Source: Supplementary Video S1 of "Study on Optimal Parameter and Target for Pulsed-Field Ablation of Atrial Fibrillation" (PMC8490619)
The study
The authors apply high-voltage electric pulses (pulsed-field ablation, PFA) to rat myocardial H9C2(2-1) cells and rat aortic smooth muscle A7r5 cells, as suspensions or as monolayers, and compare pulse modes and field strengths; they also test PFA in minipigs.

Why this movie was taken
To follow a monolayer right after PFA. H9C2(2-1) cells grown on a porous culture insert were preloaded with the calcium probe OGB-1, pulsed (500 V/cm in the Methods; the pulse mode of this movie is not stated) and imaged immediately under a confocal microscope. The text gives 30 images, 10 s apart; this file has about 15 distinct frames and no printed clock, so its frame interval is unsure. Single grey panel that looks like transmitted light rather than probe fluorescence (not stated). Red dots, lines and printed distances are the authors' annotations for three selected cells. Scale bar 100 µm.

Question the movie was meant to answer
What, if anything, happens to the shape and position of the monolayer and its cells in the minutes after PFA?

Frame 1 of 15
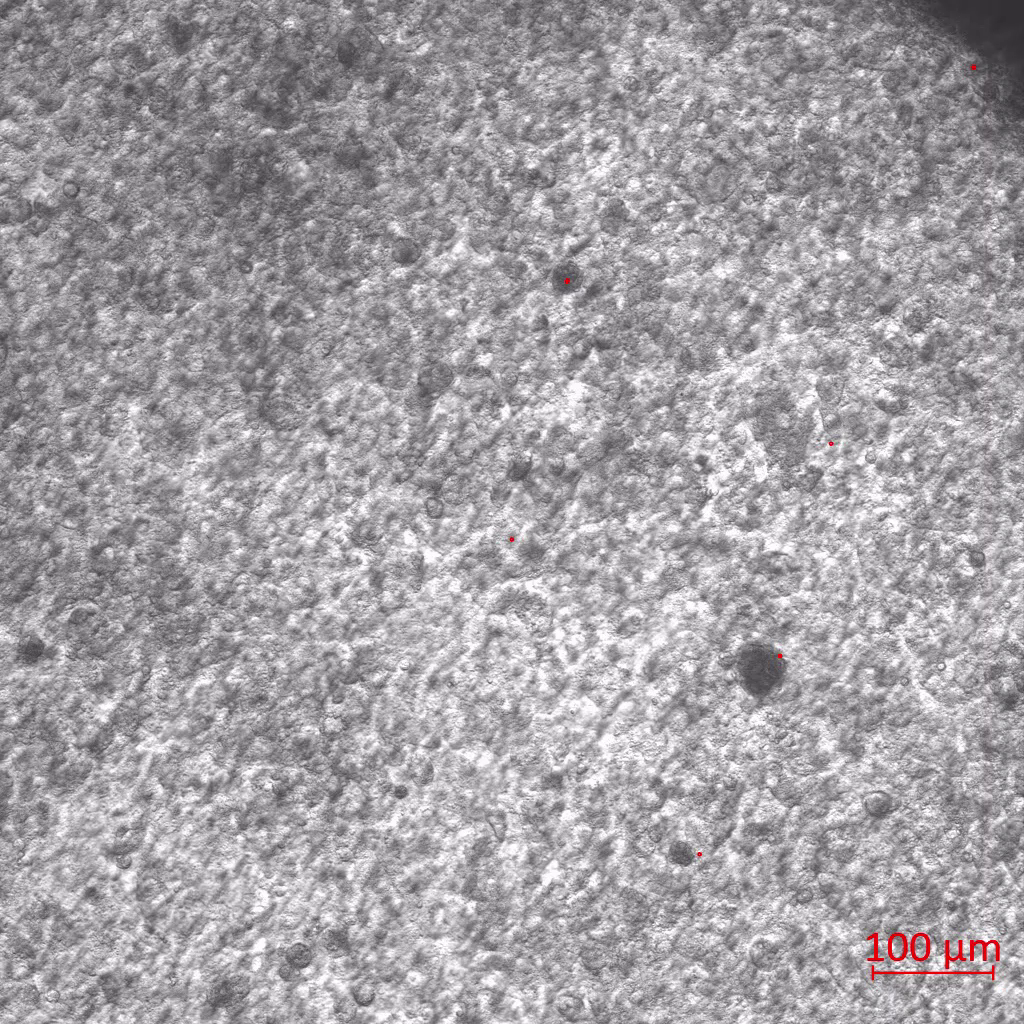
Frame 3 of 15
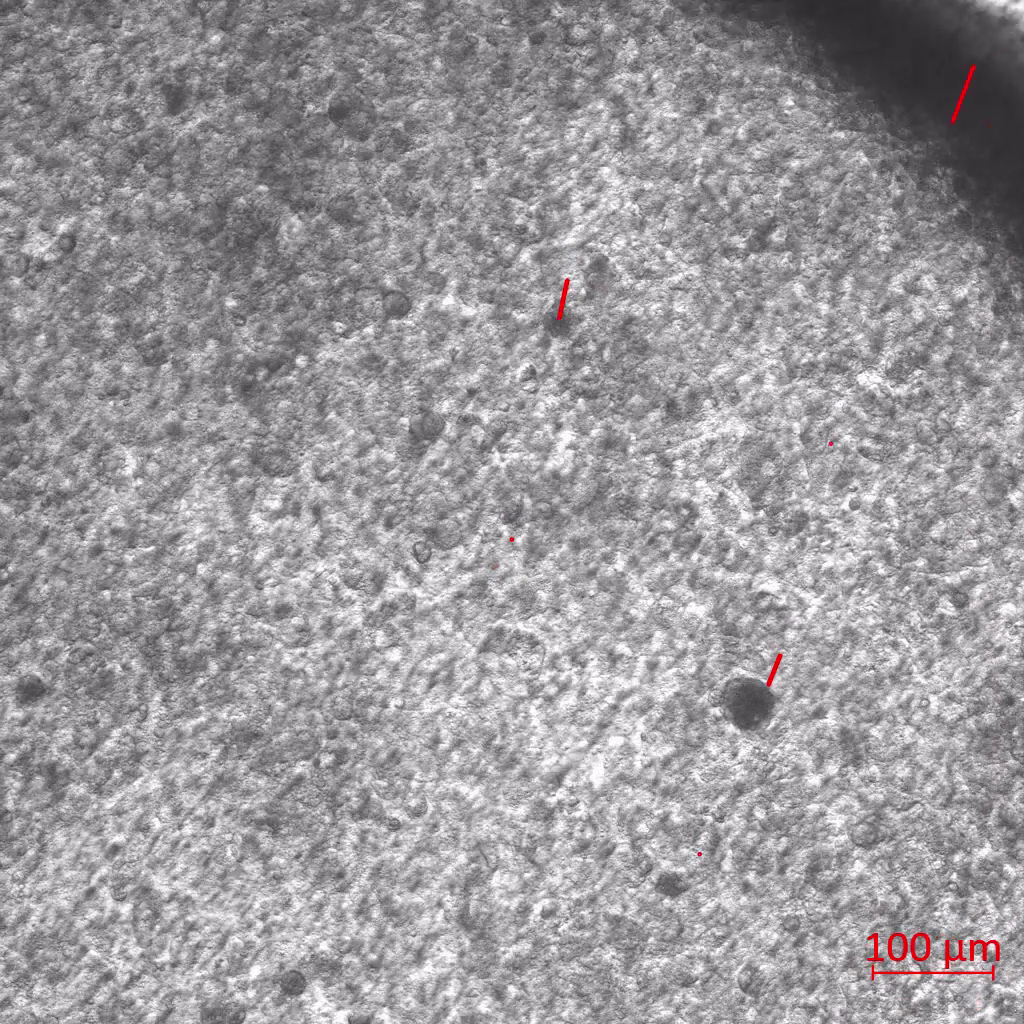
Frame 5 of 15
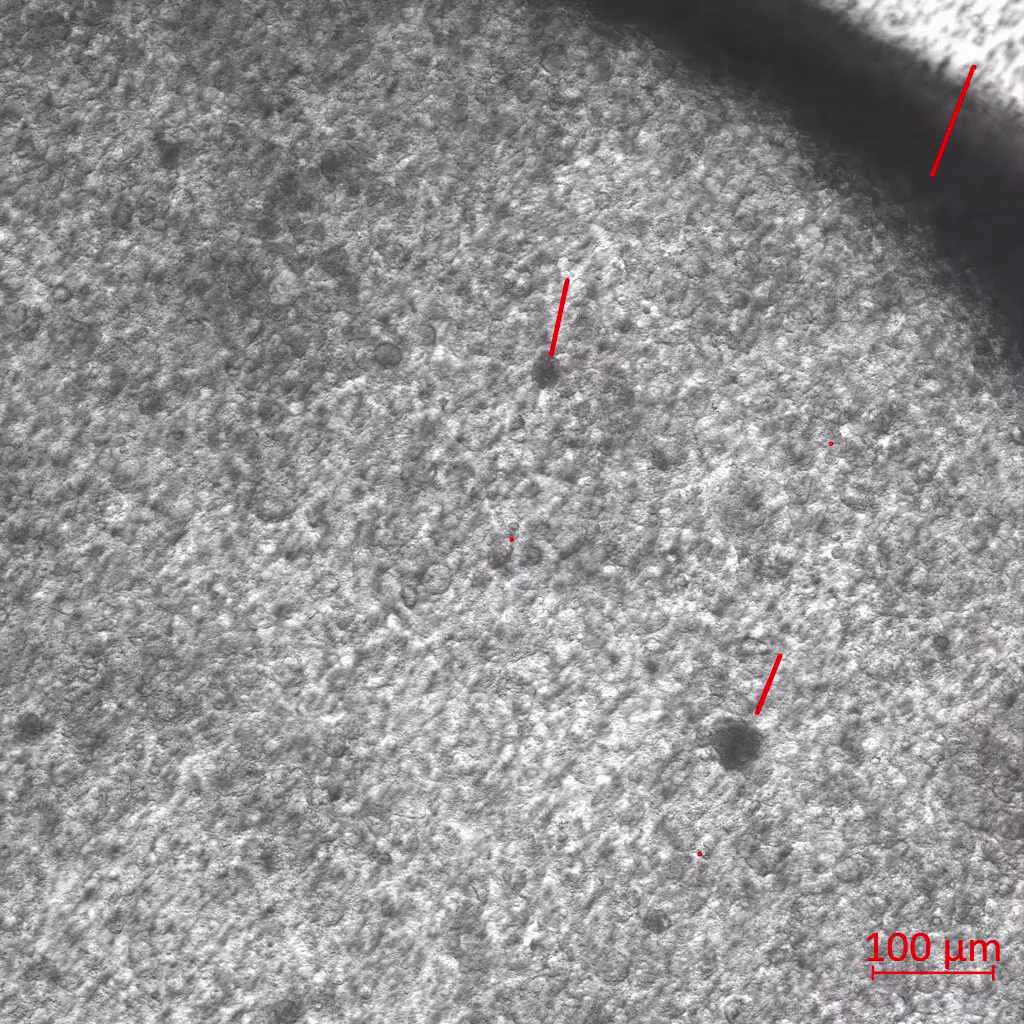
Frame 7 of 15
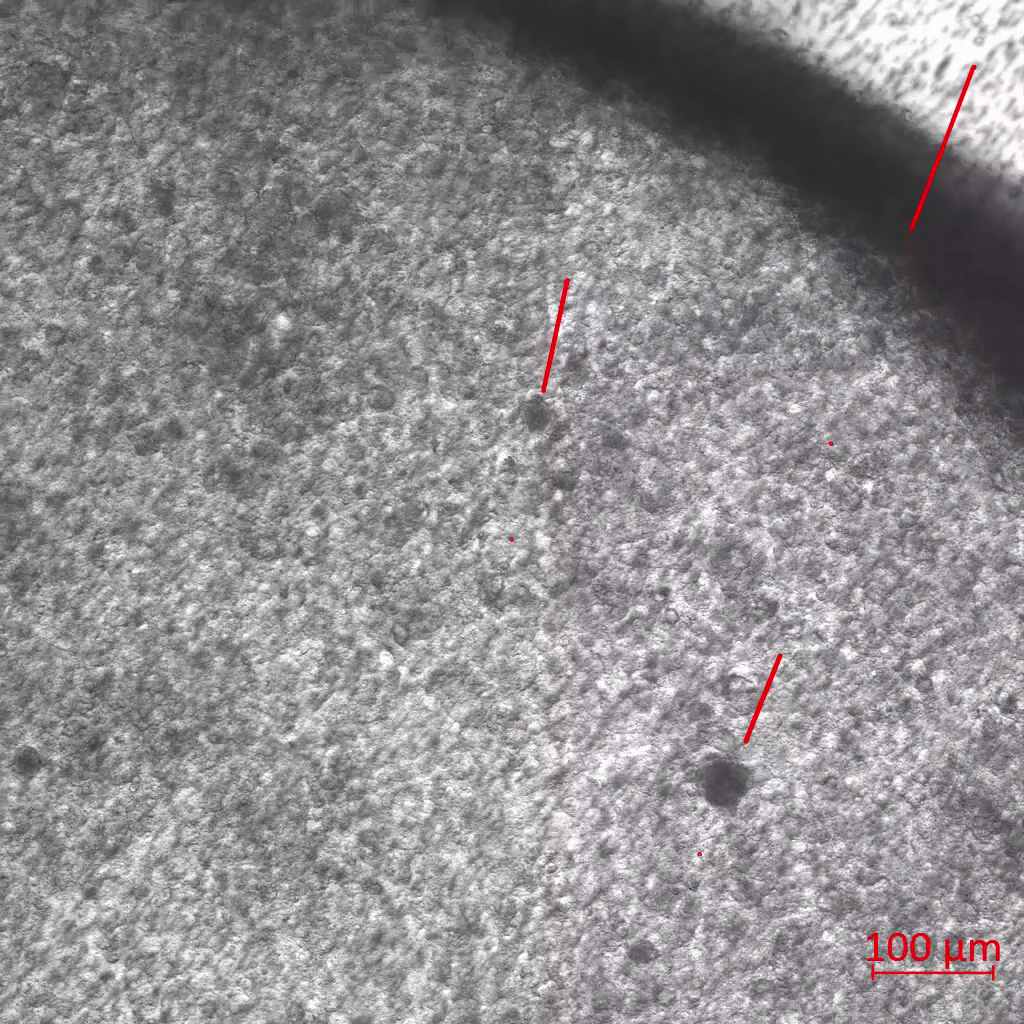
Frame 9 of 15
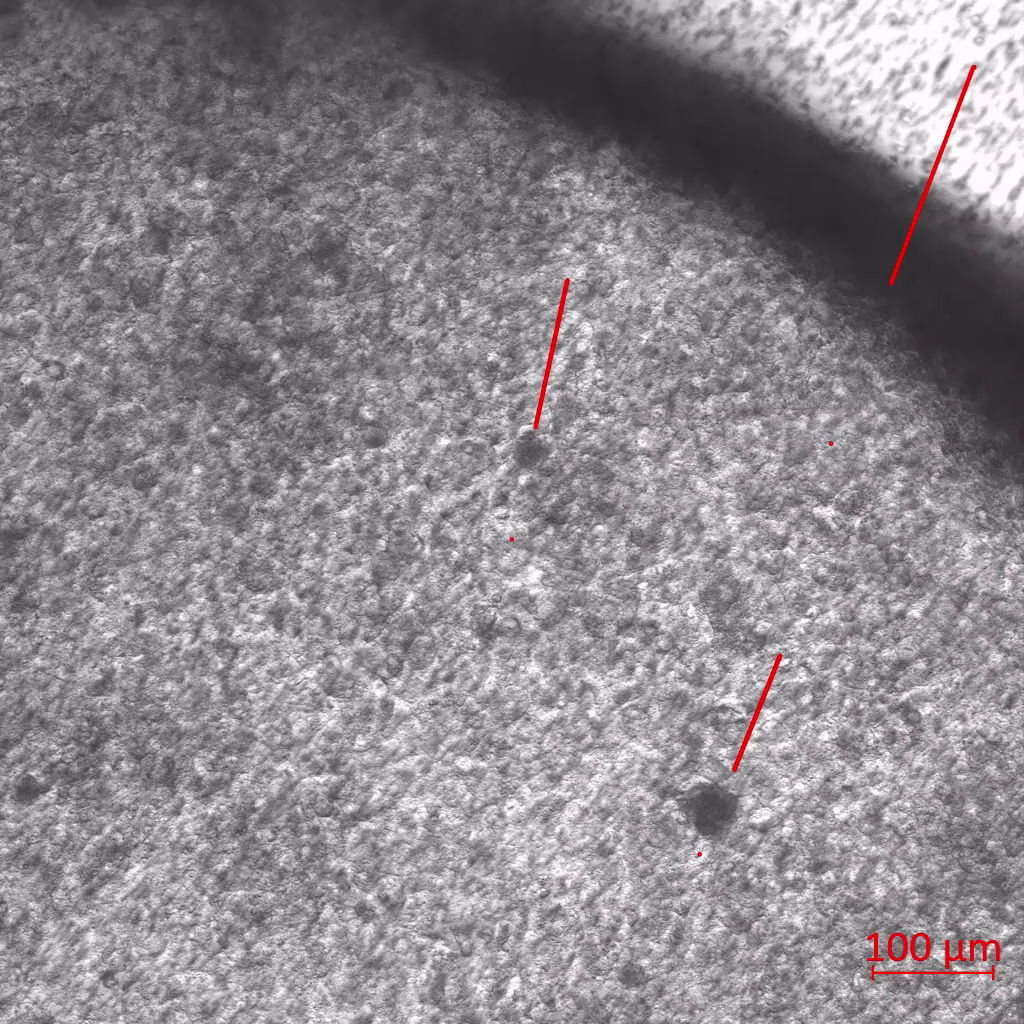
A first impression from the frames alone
Retraction speeds up before it slows, and deep cells join later than cells near the edge. Seen: near-edge cells hold their speed between the first two intervals, while the clump and deep cells speed up (clump about 30 then 35 µm, deep cells 25 then 30 µm). All depths then slow together. Inference: a sheet released everywhere at once against simple drag should be fastest at the start. A delayed interior peak instead suggests a detachment front moving inward from the margin, or contractile force still building after the pulse.

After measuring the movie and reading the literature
Pulsed cell sheet speeds up late and unevenly
In the one film available, a heart-cell sheet shrinking after electric pulses speeds up before it slows, later and more strongly further in, but also far more on one side of the view, where a lower-right patch lags and then catches up.

What could not be tested comes first: adhesion and force are not imaged, the first minute after the pulse is missing, and no comparable film exists. Everything below is one field of one sheet.

A confluent H9C2 sheet on a porous insert draws inward after pulsing. The first reader saw cells near the edge keep their speed while deep cells sped up, and suggested an inward-moving detachment front or force still building.

The early speed-up is real. The support does not move: bare membrane is fixed later and a faint texture seen through the sheet is fixed from the first interval. With that texture removed, 168 of 195 windows are more than 3% faster in the second interval than the first, and the gain rises along the direction of motion in 14 of 14 columns. Peaks also come later further in. Unequal frame timing would scale every place alike and cannot do this.

But the upper dark cell also speeds up (18.8, 20.9, 23.0 µm), and the reader's speeds are about twice too large. The gain also rises from left to right in 14 of 14 rows, and right exceeds left at matched arc radius in 19 of 19 bins. The largest gain lies inside the field at lower right (1.73-fold by interval 3). In the first interval tissue just above this area is compressed fastest and tissue below it little; by the fourth interval compression is about even. That looks like a held area coming free. Against a sharply bounded patch, the first-interval speed minimum is shallow and runs as a band through all rows.

I favour uneven release added to inward spread of motion from the free edge, at about 45%. A front that advances unevenly is the nearest rival (about 25%), supported by the compression band moving deeper in the middle and right columns. The reader's premise that a sheet released everywhere at once is fastest at the start fails for its interior, where motion must spread in from the edge; yet my simple model of this fitted poorly. A common force ramp is disfavoured because the upper left does not speed up.

The paper reports the shrinkage and its final distance, not speed. The red lines grow in equal steps and are not tracks. Fibroblast sheets that peel within minutes and stall at pinned points are known (PMC13274700). This is a modest new case of that kind.

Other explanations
1. Detachment or unloading front moving inward from the margin (reader). For: later peaks and larger gains further down in 14 of 14 columns; the band of strongest compression moves deeper between intervals 1 and 3 in the middle and right columns. Against: right and left differ at matched radius in 19 of 19 bins; the band is not clear on the left. A front arriving obliquely or unevenly would fit, and is hard to separate from patchy release. About 25%.
2. Ordinary elastic sheet with drag and a free edge, released all at once. For: established mechanics plus inference say that net force then acts at the edge, so deep points peak late; the reader's premise that everything should be fastest at the start fails in the interior. Against: my half-space model left 1.2-1.4 µm residuals and an odd start time of 51-57 s; a symmetric sheet gives no left-right difference. About 15%.
3. Contractile force still building after the pulse. For: 168 of 195 windows speed up. Against: 11 windows do not (v2/v1 at most 1.01), at upper left, so a common ramp is not enough. About 8%.
4. Lift, tilt or defocus at lower right. For: sharpness there dips about 9% in frames 2-3. Against: it recovers in frame 4 while the speed pattern continues. About 5%.
5. Unequal frame intervals, drift or tracking bias. Against: ratios span about 1.0-1.6 in the same frame pair, and the fixed texture does not move. About 2%.

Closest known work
Nearest: PMC13274700 (passages opened): dense fibroblast sheets, cut free at the edge, peel and contract in 5-25 min and stall at points pinned to the surface; several actin drugs do not stop it. Same: edge-led retraction, uneven pinning, minutes. Differs: no pulses, fibroblasts on PDMS; no speed map in the passages read. Left as new: the measured early speed-up and its uneven map in a pulsed H9C2 sheet, in one field.
PMC6398478 (passages opened): contractile epithelial layers detach in tubes over days.
PMC3531359 (passages opened): electroporated endothelial monolayers, cytoskeletal change and shrinkage over hours; no retraction dynamics in passages read.
PMC9612150 (passages opened): pulsed cardiomyocyte monolayers; dead cells lift off after hours.
PMC10165398 (abstract only): partial adhesion loss triggers contractile rounding of single cells.
PMC8490619 (source, passages opened): reports the shrinkage, not its speed.

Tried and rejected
Frame timing and stage drift. First tracking without fixed-pattern removal, and one lower-left track that locked onto the static texture. Depth-only explanation. Half-space diffusion model as a quantitative fit. Printed distances as speed data. Exponential back-extrapolation of missing motion, dropped because it used the contaminated tracking and implied a deficit everywhere. My earlier wording of a patch lagging 'up to 40%' is dropped for the same reason.

